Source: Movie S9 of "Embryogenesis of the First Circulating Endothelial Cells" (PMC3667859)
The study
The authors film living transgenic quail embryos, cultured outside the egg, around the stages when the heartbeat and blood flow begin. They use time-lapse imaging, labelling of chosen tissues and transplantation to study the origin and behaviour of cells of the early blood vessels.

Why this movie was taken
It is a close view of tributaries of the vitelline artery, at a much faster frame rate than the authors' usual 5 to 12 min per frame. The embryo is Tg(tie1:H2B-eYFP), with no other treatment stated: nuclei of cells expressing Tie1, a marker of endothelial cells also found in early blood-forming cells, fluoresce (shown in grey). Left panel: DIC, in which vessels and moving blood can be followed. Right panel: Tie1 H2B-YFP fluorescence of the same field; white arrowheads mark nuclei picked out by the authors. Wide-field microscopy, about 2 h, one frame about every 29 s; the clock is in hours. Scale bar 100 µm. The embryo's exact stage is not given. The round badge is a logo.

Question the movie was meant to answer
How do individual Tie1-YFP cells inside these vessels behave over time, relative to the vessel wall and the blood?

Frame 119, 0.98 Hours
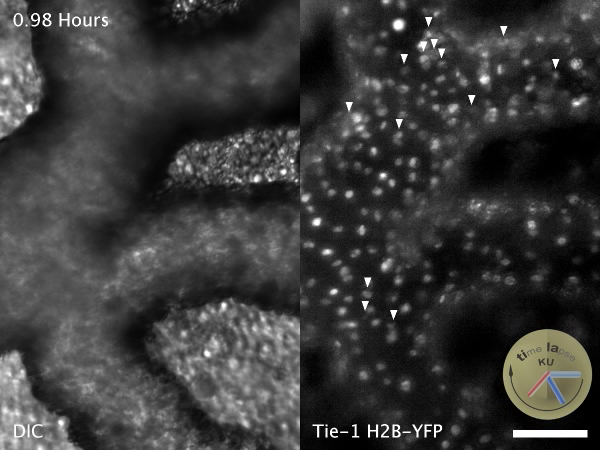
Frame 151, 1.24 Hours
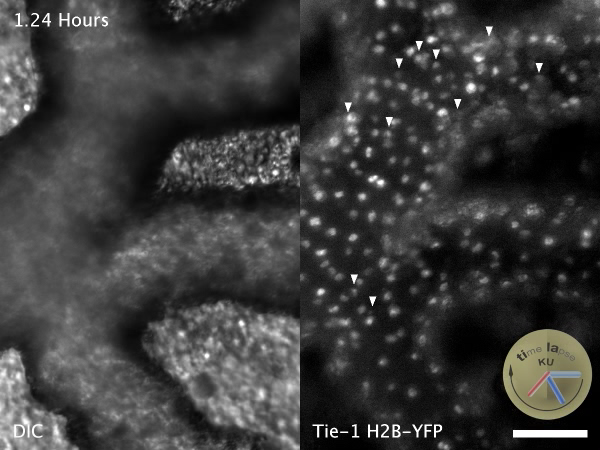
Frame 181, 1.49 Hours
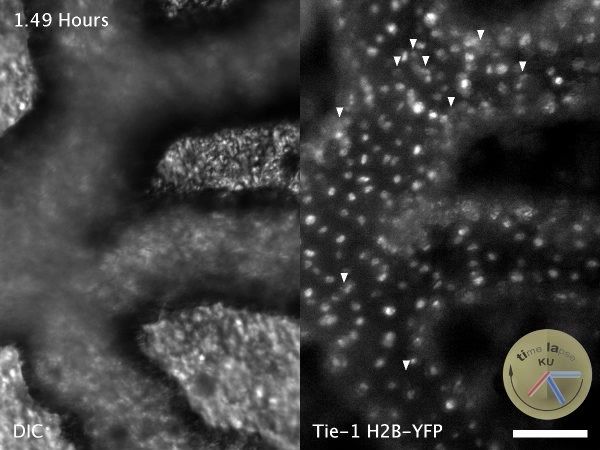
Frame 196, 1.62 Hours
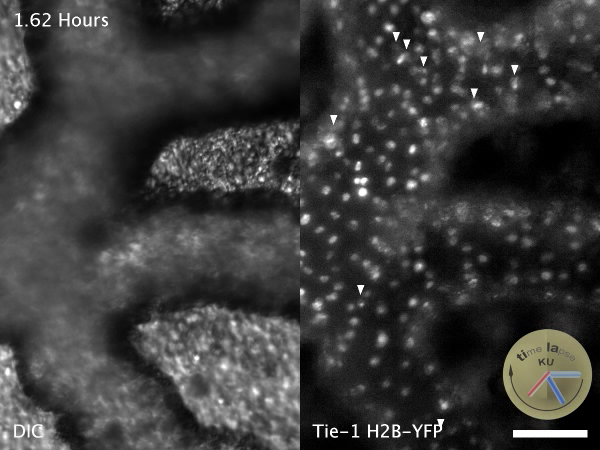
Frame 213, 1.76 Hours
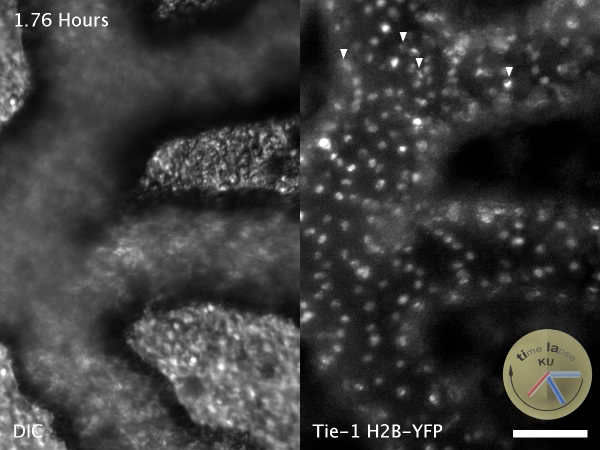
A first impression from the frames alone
A steady creeper becomes a runner. Seen: a marked nucleus creeps about 18 and then 25 µm at roughly 1–1.5 µm/min past nearly still neighbours. It pauses, accelerates near 1.41 h to about 20–30 µm/min and travels down the side branch, while the marked cell next to it stays. Inference: creeping and release may be two phases of one programme, with adhesion lost gradually. Some apparent endothelial crawlers may therefore be cells about to leave, or blood-forming cells moving over the endothelium.

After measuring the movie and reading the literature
Slow-rolling dim speck later hops downstream
One small, dim fluorescent speck inside a quail embryo artery creeps slowly past the wall and then moves into a side branch in abrupt hops; this roll-then-swept-away sequence is what the authors already describe for the movie.

The tests that would settle the cause were not possible: blood speed cannot be read at 29 s per frame, and nothing here labels adhesion or cell type. What remains is one track, 1 of 18 arrows.

In the lower channel the marked speck creeps rightward at 0.9-1.5 µm/min relative to the wall from frame 105 to 151, above the neighbours' median scatter of about 0.3-0.7 µm/min. It is not unique: in 5 of 6 creep intervals some neighbour had a larger residual, and 2 of 20 neighbours made a larger raw net move. It quickens to about 3 µm/min, hops at 1.34 h, halts, hops again from 1.41 h, and enters the side branch in stretches averaging 15-30 µm/min broken by halts. Its marked neighbour stays near 0.27 µm/min until its arrow ends near frame 196.

Two facts temper the story. The object is small and dim: FWHM about 6 µm and roughly 12% of a typical nucleus's signal, though the nuclear sample excluded dim spots and the peak under the arrow briefly read near 100 at frames 154 and 183. And identity leans on the authors' arrow. The speck is hidden on a bright pair at 172-176 and almost invisible at 179-180. At 185 the arrow lands where a faint spot already lay; that spot brightens only at 188-192, so a swap there is quite possible. Before frame 85 the arrow cannot be tied to this speck; from 195 it enters the printed label.

Gradual adhesion loss is not supported: apart from a modest rise before the first hop, speed alternates between hops and near-stops. The change coincides with a sharp turn into the branch, so place in the flow may matter; that is inference. Five slow arrows also show one late fast window, and the legend says some cells only vibrate before leaving, so creep seems unnecessary for departure. The correlation of creep speed with running is post hoc and is not counted.

The sequence is the paper's own message. The S9 legend says rolling cells are eventually swept away, that some cells combine behaviours, and that every arrowed cell enters circulation; the text defines saltatory motion. A blood-forming identity is also anticipated: weakly fluorescent blood cells contain haemoglobin and lack QH1. What is left as new is one measured track and its low signal. None of four other movies gave an independent repeat. Interest is low.

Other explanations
(a) Low-Tie1 blood-forming cell rather than shed endothelium. For: about 12% of nuclear signal; the paper's weakly YFP-positive blood cells are benzidine-positive and QH1-negative. Against: no marker here, and the spot is small for a nucleus. About 30%; compatible with the best explanation.
(b) Nuclear fragment or debris. For: small and dim, which defocus alone would not give. Against: no break-up seen. About 25%; compatible.
(c) Two or more objects joined by the arrow. For: hidden at 172-176; pre-existing spot at the frame-185 landing site that did not brighten for three frames. Against: visible spot at 163-171 and 177-178; later brightening at 188-192. About 25% for a swap that breaks creep-to-run; about 45% for the part after 185.
(d) Speed set by place, not adhesion. For: a roughly 90-degree turn and acceleration on entering the side branch. Against: local flow not measurable. About 40% as a contributor.
(e) Gradual adhesion loss as one programme. For: rise to about 3 µm/min before the first hop. Against: renewed halts at 165-171 and 187-192. About 15%.

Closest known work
PMC3667859 (source; opened, read in part) is the nearest: same movie, same sequence stated in the legend. What is left as new is only one cell's measured track and how dim and small it is. PMC2939056 (opened by keyword): same Tie1 quail line; wall endothelial cells moving against flow within aortic walls, not intraluminal release. PMC3195083 (search opening only): circulating endothelial cell origin in quail-chick chimeras. PMC5341067 (search opening only): mouse yolk-sac erythro-myeloid progenitors arising from endothelium. PMC3603207 (search opening only): neutrophil intraluminal crawling, near the leukocyte analogy the authors draw.

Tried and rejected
Creepers versus runners: of 18 arrows, 3 (3, 4, 10) had at least two windows above 4 µm/min and also the three highest pre-run speeds (1.09, 0.69, 1.65; next 0.64). Rejected: cut-off chosen afterwards, arrows author-selected, and the targets of 4 and 10 are not cleanly isolated. Against the idea, 5 more arrows (0, 5, 12, 14, 15) passed 4 µm/min in one late window after only 0.27-0.54 µm/min; I viewed only arrow 14 of these, and some may be linking errors. A fair comparison with unmarked cells was not possible because the linker capped steps.
Brightening of the nuclear pair at 172-181 as proof of overlap: rejected, it outlasts the hidden period and includes arrow pixels. Movie S1 tracks: the four hits viewed were at the logo, scale bar or a crowded patch. Blood speed from DIC: not measurable at 29 s per frame.

